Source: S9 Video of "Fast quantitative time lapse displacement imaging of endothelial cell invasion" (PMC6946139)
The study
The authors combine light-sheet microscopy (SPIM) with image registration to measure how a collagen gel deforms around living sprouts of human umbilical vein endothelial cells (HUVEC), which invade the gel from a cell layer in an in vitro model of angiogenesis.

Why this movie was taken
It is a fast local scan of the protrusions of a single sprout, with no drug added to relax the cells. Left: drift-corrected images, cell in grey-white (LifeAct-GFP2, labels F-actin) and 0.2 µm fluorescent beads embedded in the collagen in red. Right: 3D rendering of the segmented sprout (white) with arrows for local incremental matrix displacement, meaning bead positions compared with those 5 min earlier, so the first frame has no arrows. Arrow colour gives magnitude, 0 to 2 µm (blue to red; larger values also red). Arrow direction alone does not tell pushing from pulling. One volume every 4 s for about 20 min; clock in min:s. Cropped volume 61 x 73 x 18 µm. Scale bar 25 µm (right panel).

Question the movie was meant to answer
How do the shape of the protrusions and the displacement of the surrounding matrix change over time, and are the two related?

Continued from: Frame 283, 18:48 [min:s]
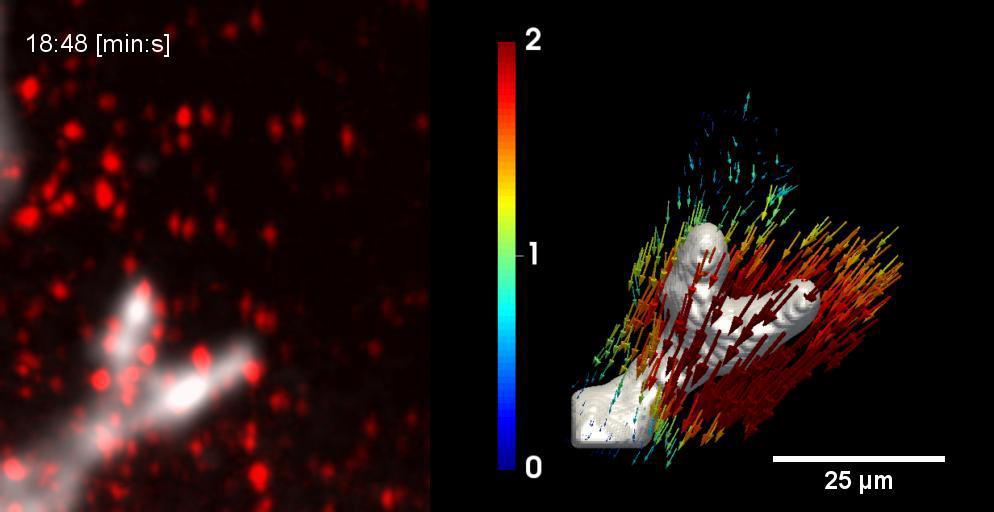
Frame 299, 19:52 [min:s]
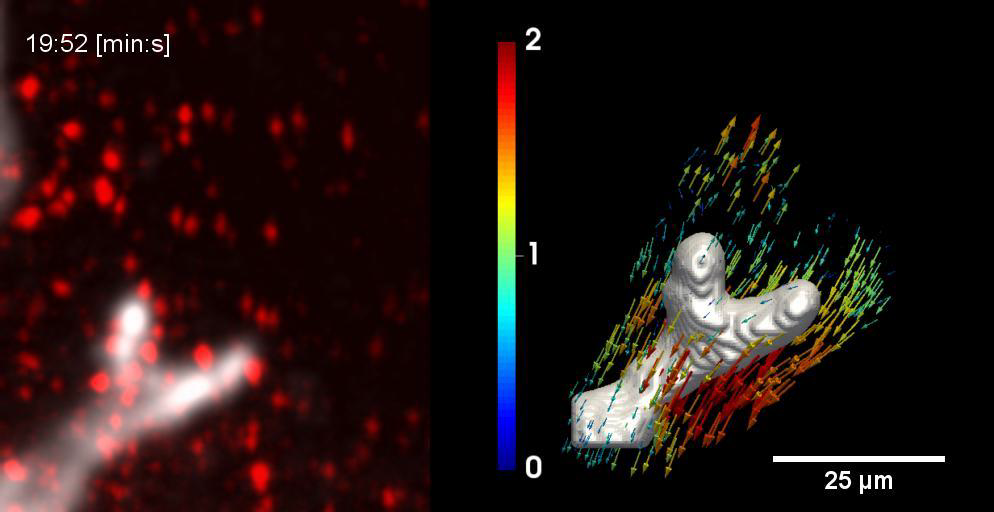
The contraction is fading at the shorter branch, which holds its length, while the longer branch still withdraws about 1.5 to 2 µm and rounds up. F-actin condenses again near the longer tip, though its proximal shaft stays dimmer than before, and spreads more evenly along the shorter shaft. Contractile compaction or renewed assembly could restore the tip signal.

Collagen ahead of the longer tip reverses: its weak inward displacement vanishes by about 19:08, then turns outward, reaching about 1 to 1.5 µm. The beads confirm it, moving about 0.4 µm outward in this minute and about 1 µm over five minutes. Gel beside the stalk does not move that way, so this is not drift. Tip and gel moving apart fits lost adhesions and elastic recoil.

Beads between the branches and beside the shorter one also begin to spring back, by about 0.1 to 0.4 µm, so tension is probably easing there as well. Displacement between the branches falls from at least 2 µm to about 0.5–1 µm, mainly as the five-minute reference passes the rapid pull near 14:00. The shorter branch's outer flank still shows about 1.5–2 µm inward. Matrix movement thus relates to branch shape, but depends on local grip and timing.

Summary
The sprout's two F-actin-rich branches first explore while the collagen around them relaxes outward, then contract, pull it back and withdraw. Early on, the shorter branch pushes out a lobe at 02:56–03:44, while the longer one extends a side probe by 04:56 and withdraws it by 07:32. Gel ahead of the tips moves about 1 to 2 µm outward and stalk gel about 1.5 µm rearward, starting before the lobe and holding from about 08:00, while F-actin fades in both branches. Released tension explains this better than pushing. From about 10:15 the gel turns inward and converges on the fork from the longer tip and the stalk, as expected if actomyosin shortens against adhesions that still grip. Stalk gel stops advancing at about 13:15. The longer branch retracts fastest at 13:36–14:12 and the shorter follows from about 14:30–15:00, as F-actin brightens in both. The convergence point then moves into the stalk, clearly so by 16:24. Retraction slows near 18:48, and the longer tip is still withdrawing at 19:52 while gel ahead of it recoils. Since 13:36 the longer tip has withdrawn about 14 to 15 µm and the shorter about 9 µm, while beads beside the shorter branch moved only about 2 to 3 µm. The tips therefore probably slip or disassemble actin while the flanks keep partial grip.

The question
The movie answers partly. Protrusion shape and matrix movement both change within minutes and are related, most clearly during retraction: displacement of about 1 to 1.5 µm at 13:36 becomes at least 2 µm at 14:12–16:24 as the branches shorten, and the beads confirm it. The coupling is local and variable. Collagen ahead of the longer tip stops following it by about 13:36, and moves outward from about 17:30 while the tip still withdraws. Extension is also accompanied by matrix movement, since each tip advanced about 2 µm by 05:00 as gel ahead moved outward, but that movement began before the shorter branch's lobe and also occurred at the stalk, so it is not simply pushing. Five-minute arrows lag the beads by a minute or more, the scale saturates, and no force, myosin or adhesion marker is present, so cause remains inferred. It is one sprout.

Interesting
1. A faint LifeAct spot remains near the longer branch's former tip from 14:12 to the end. It derives from the tip's hook, which thins to a strand by 12:24 and then separates, so retraction probably leaves an anchored membrane or actin remnant. Moderate confidence. Test with a membrane dye and an integrin label.

2. F-actin in the branches and gel movement run in parallel: LifeAct fades as the gel relaxes outward, condenses at the longer tip around 13:12–13:36 just before fastest retraction, and later gathers in the shorter shaft and behind the fork. In HUVEC on flat substrates, Rho is active in retractions and absent from protrusions, and myosin follows with a delay (PMC11378911); a similar pulse could act here. The sequence is fairly certain, the mechanism is not. Test by imaging a Rho sensor, myosin light chain and paxillin together, with and without a ROCK inhibitor.

3. The branches retract one after the other, and the convergence point moves from the fork into the stalk. Contractility might spread through the shared stalk, or collagen might transmit tension between branches. Moderate confidence in the order, low in the cause. Test by laser-cutting one branch or locally photoactivating RhoA, then measuring delays in more sprouts against a fixed, relaxed reference.

